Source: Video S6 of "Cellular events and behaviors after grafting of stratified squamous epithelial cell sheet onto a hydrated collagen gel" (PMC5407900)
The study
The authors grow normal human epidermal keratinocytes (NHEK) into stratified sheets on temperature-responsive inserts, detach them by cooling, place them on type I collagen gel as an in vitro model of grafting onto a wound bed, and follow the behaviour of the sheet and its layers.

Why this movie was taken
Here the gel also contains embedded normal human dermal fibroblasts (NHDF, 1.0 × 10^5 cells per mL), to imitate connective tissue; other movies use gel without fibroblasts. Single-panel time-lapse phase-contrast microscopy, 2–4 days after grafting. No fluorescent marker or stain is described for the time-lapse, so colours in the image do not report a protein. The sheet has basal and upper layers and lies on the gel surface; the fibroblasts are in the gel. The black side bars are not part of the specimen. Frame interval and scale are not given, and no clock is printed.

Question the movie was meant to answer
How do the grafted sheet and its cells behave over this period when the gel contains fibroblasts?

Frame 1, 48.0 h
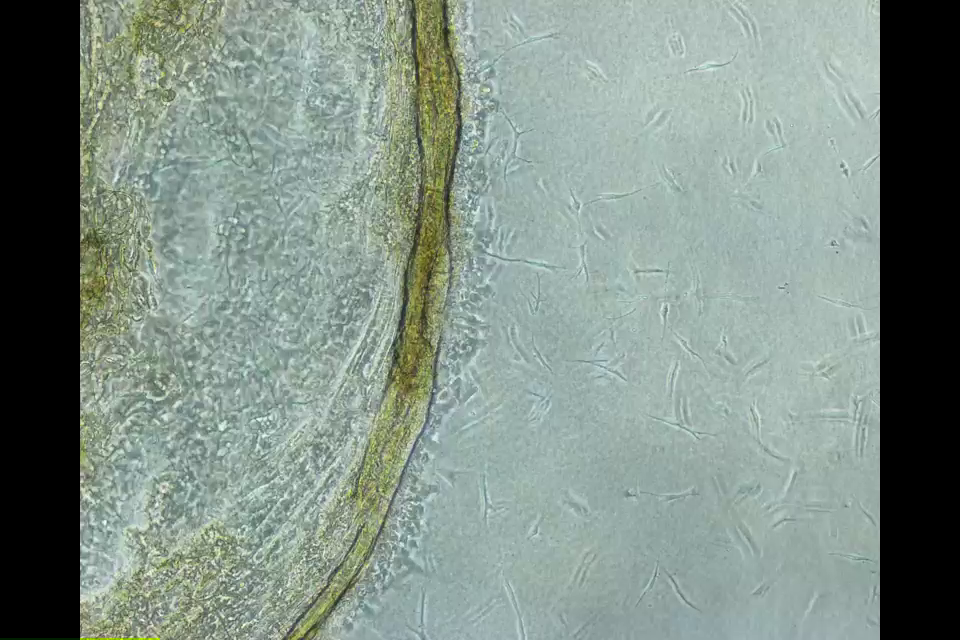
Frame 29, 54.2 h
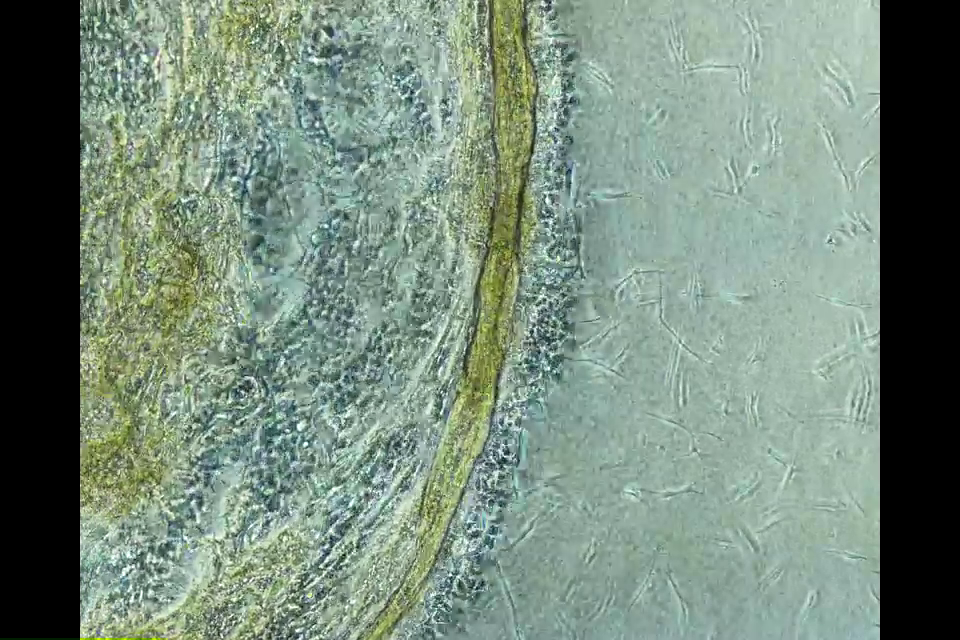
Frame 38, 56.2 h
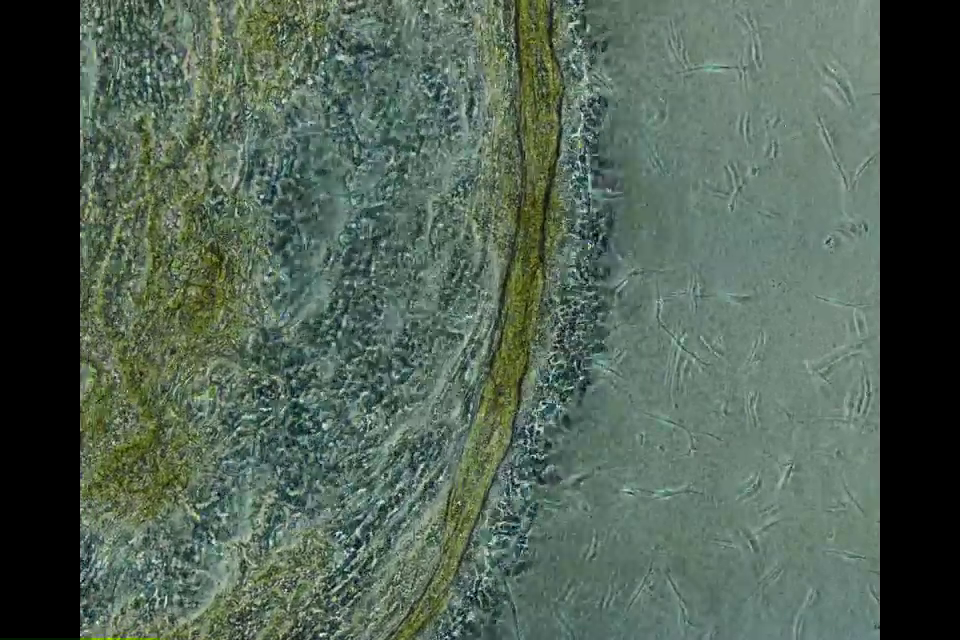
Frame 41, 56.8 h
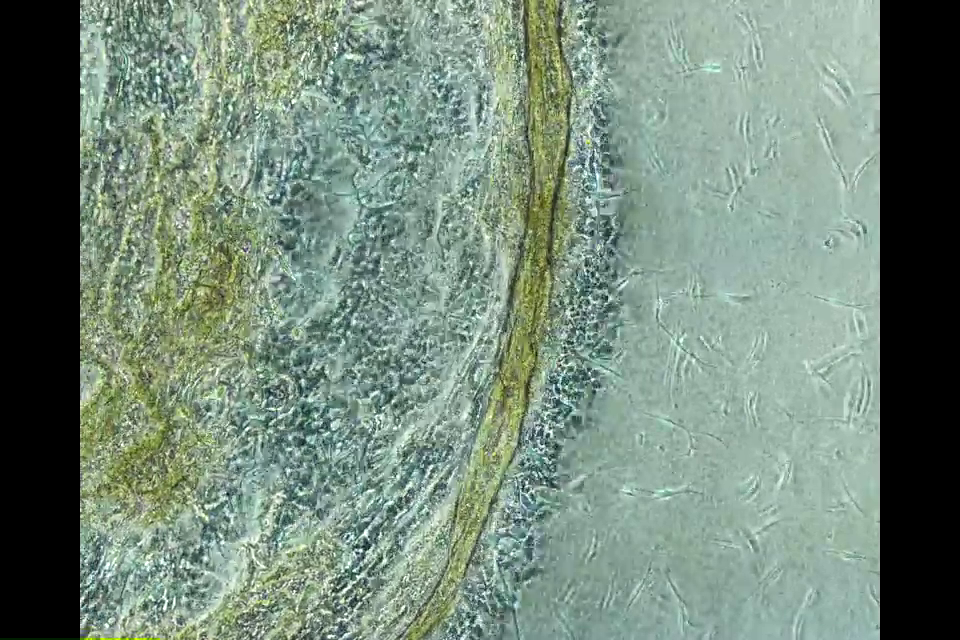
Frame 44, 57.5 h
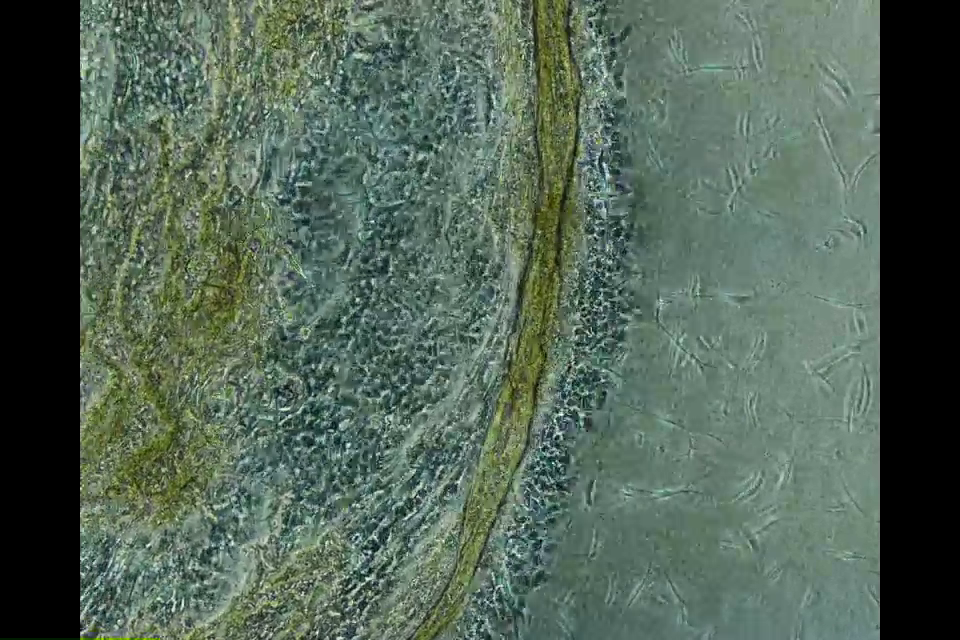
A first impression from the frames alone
The interior sets the pace first, then the front: compaction gives way to extension. Seen: early on the deep layers outrun the thick margin. The two then match by about 54-59 h, and by 65 h the basal fringe gains on the band while the deep tissue lags. Known: coordinated locomotion in keratinocyte sheets can arise without a free edge. Inference: the whole basal layer may start crawling before the folded margin has good grip, so the main traction may shift from distributed to edge-weighted. The background does not predict this order. Relaxation of a recoiled sheet or growth pressure could also explain the early phase.

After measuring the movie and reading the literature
Graft interior outruns its rim, then rim leads
In one skin-cell graft filmed from two days on a gel with connective-tissue cells, tissue deep in the sheet first moved outward faster than the thick rim and squeezed the zone behind it, until the rim sped up to match and the outermost cells later pulled ahead.

The cause is untested: cutting behind the rim, mapping traction, labelling layers, blocking division and repeating the graft cannot be done from this file. What can be said is the order of speeds in one graft.

A grafted keratinocyte sheet first recoils, then spreads. The paper describes contracting upper layers and crawling basal cells, with basal cells at the front leading. In this graft, on fibroblast-bearing gel, the interior moves faster than the rim at first. The 73 distinct images show still gel ahead of the sheet. At 48-50 h deep tissue moves 8.0-8.4 px per interval and the band 5.7-5.8, the fall spanning about 150 px. All 16 overlapping lanes agree for four intervals. In 5 of 5 landmark tracks the deep-to-band gap shrinks by 5-7% by 56 h; it re-extends in the four that remain by 72 h. Speeds match near 58 h; by 63 h no lane has the interior ahead, and the fringe moves at 10-11.

The emphasis differs from the first reading. The interior held 8-9 until about 60 h while the rim rose from 5.8 to 9.2. A lagging rim caught up; deep slowing came later. In a few lanes the outermost cells already outpaced the band at the start, so the laggard is the band.

The full sequence repeats in 0 of 3 comparable movies. At the same nominal age the fibroblast-free graft has a leading front in 4 of 4 lanes. The earlier fibroblast-free movie has a small interior lead after reversal, 8 of 11 intervals with 3 ties. The earlier fibroblast movie is split, 2 for, 1 tie, 1 against, and its edge stops retracting before its interior. Stage, fibroblasts and individual graft cannot be separated.

The best explanation is broad outward motion, probably basal crawling, held back for some hours by a contracted or poorly attached rim. The paper's opposing arrows for the two layers come close to it. Release of stored compression and sliding of the whole graft remain open. Growth pressure is unlikely because Ki67-positive cells fall fourfold by day 1. A shift in traction is not shown.

Edge-free keratinocyte motion over millimetres and follower traction before leaders are known; a proliferation-blocked monolayer starts in the opposite order. What remains is a measured, single-graft speed order that the paper does not report.

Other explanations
1. Release of compression stored at recoil (about 22%): compaction behind a held rim fits. Against: deep speed is sustained at 8-9 until about 60 h with no decay. Not excluded for the first hours.
2. Whole-graft sliding with a dragging rim (about 18%): uniform interior speed fits. Against: sideways spread dv/dy about +0.004 per interval suggests expansion. One field cannot exclude it, and S2 moves diagonally.
3. Growth pressure (about 4%): Ki67-positive cells fall from 144 to 36 by day 1 and 23 by day 7 without fibroblasts; paper reports no difference with them. Division block untested.
4. Fibroblast contraction of the gel (about 3%): gel ahead is still; gel under the sheet is unseen.
5. Tracking, focus, layer or compression artefact (about 3%): sign holds in landmarks, 5 of 5, and 16 of 16 lanes; size could be altered by focus on another layer.

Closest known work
PMC5407900 (source, opened): nearest in system; opposing upper-layer contraction and basal crawling. Does not measure the speed order in S6.
PMC6131553 (opened, passages): nearest in phenomenon; confluent human keratinocytes move together over millimetres with no edge after serum re-stimulation. Differs: no stratified graft rim, compaction or crossover.
PMC6110746 (opened, passages): cells 2-6 rows behind future leaders raise traction first (MDCK; similar in HaCaT). Differs: local and force-based.
PMC5990758 (opened, passages): MDCK without proliferation; far cells start at rest while front cells move, the opposite onset.
PMC4556056 and PMC3599259: abstract openings only (stratified TE-10 migration and ROCK; contraction of detached keratinocyte sheets).
Left as new: the interior-over-rim order, local 5-7% compaction and rim catch-up, in one graft. Searches found no report of it.

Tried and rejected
Drift: rejected. Repeated frames: only distinct images used. Uneven frame intervals: deep and margin are compared within the same interval. S1's apparent gradient of 2.7 to 1.2 was largely patches mixing edge and gel; small patches cut it to about 10-15%, so S1 is not counted as a repeat. My first reading of S5 (1.4 inside against 1.1 at edge) rested on the last interval; all four post-reversal intervals give 2 for, 1 tie, 1 against, so it is withdrawn as support. S2's x component is not the true outward speed. Scale is approximate, so only px are used.

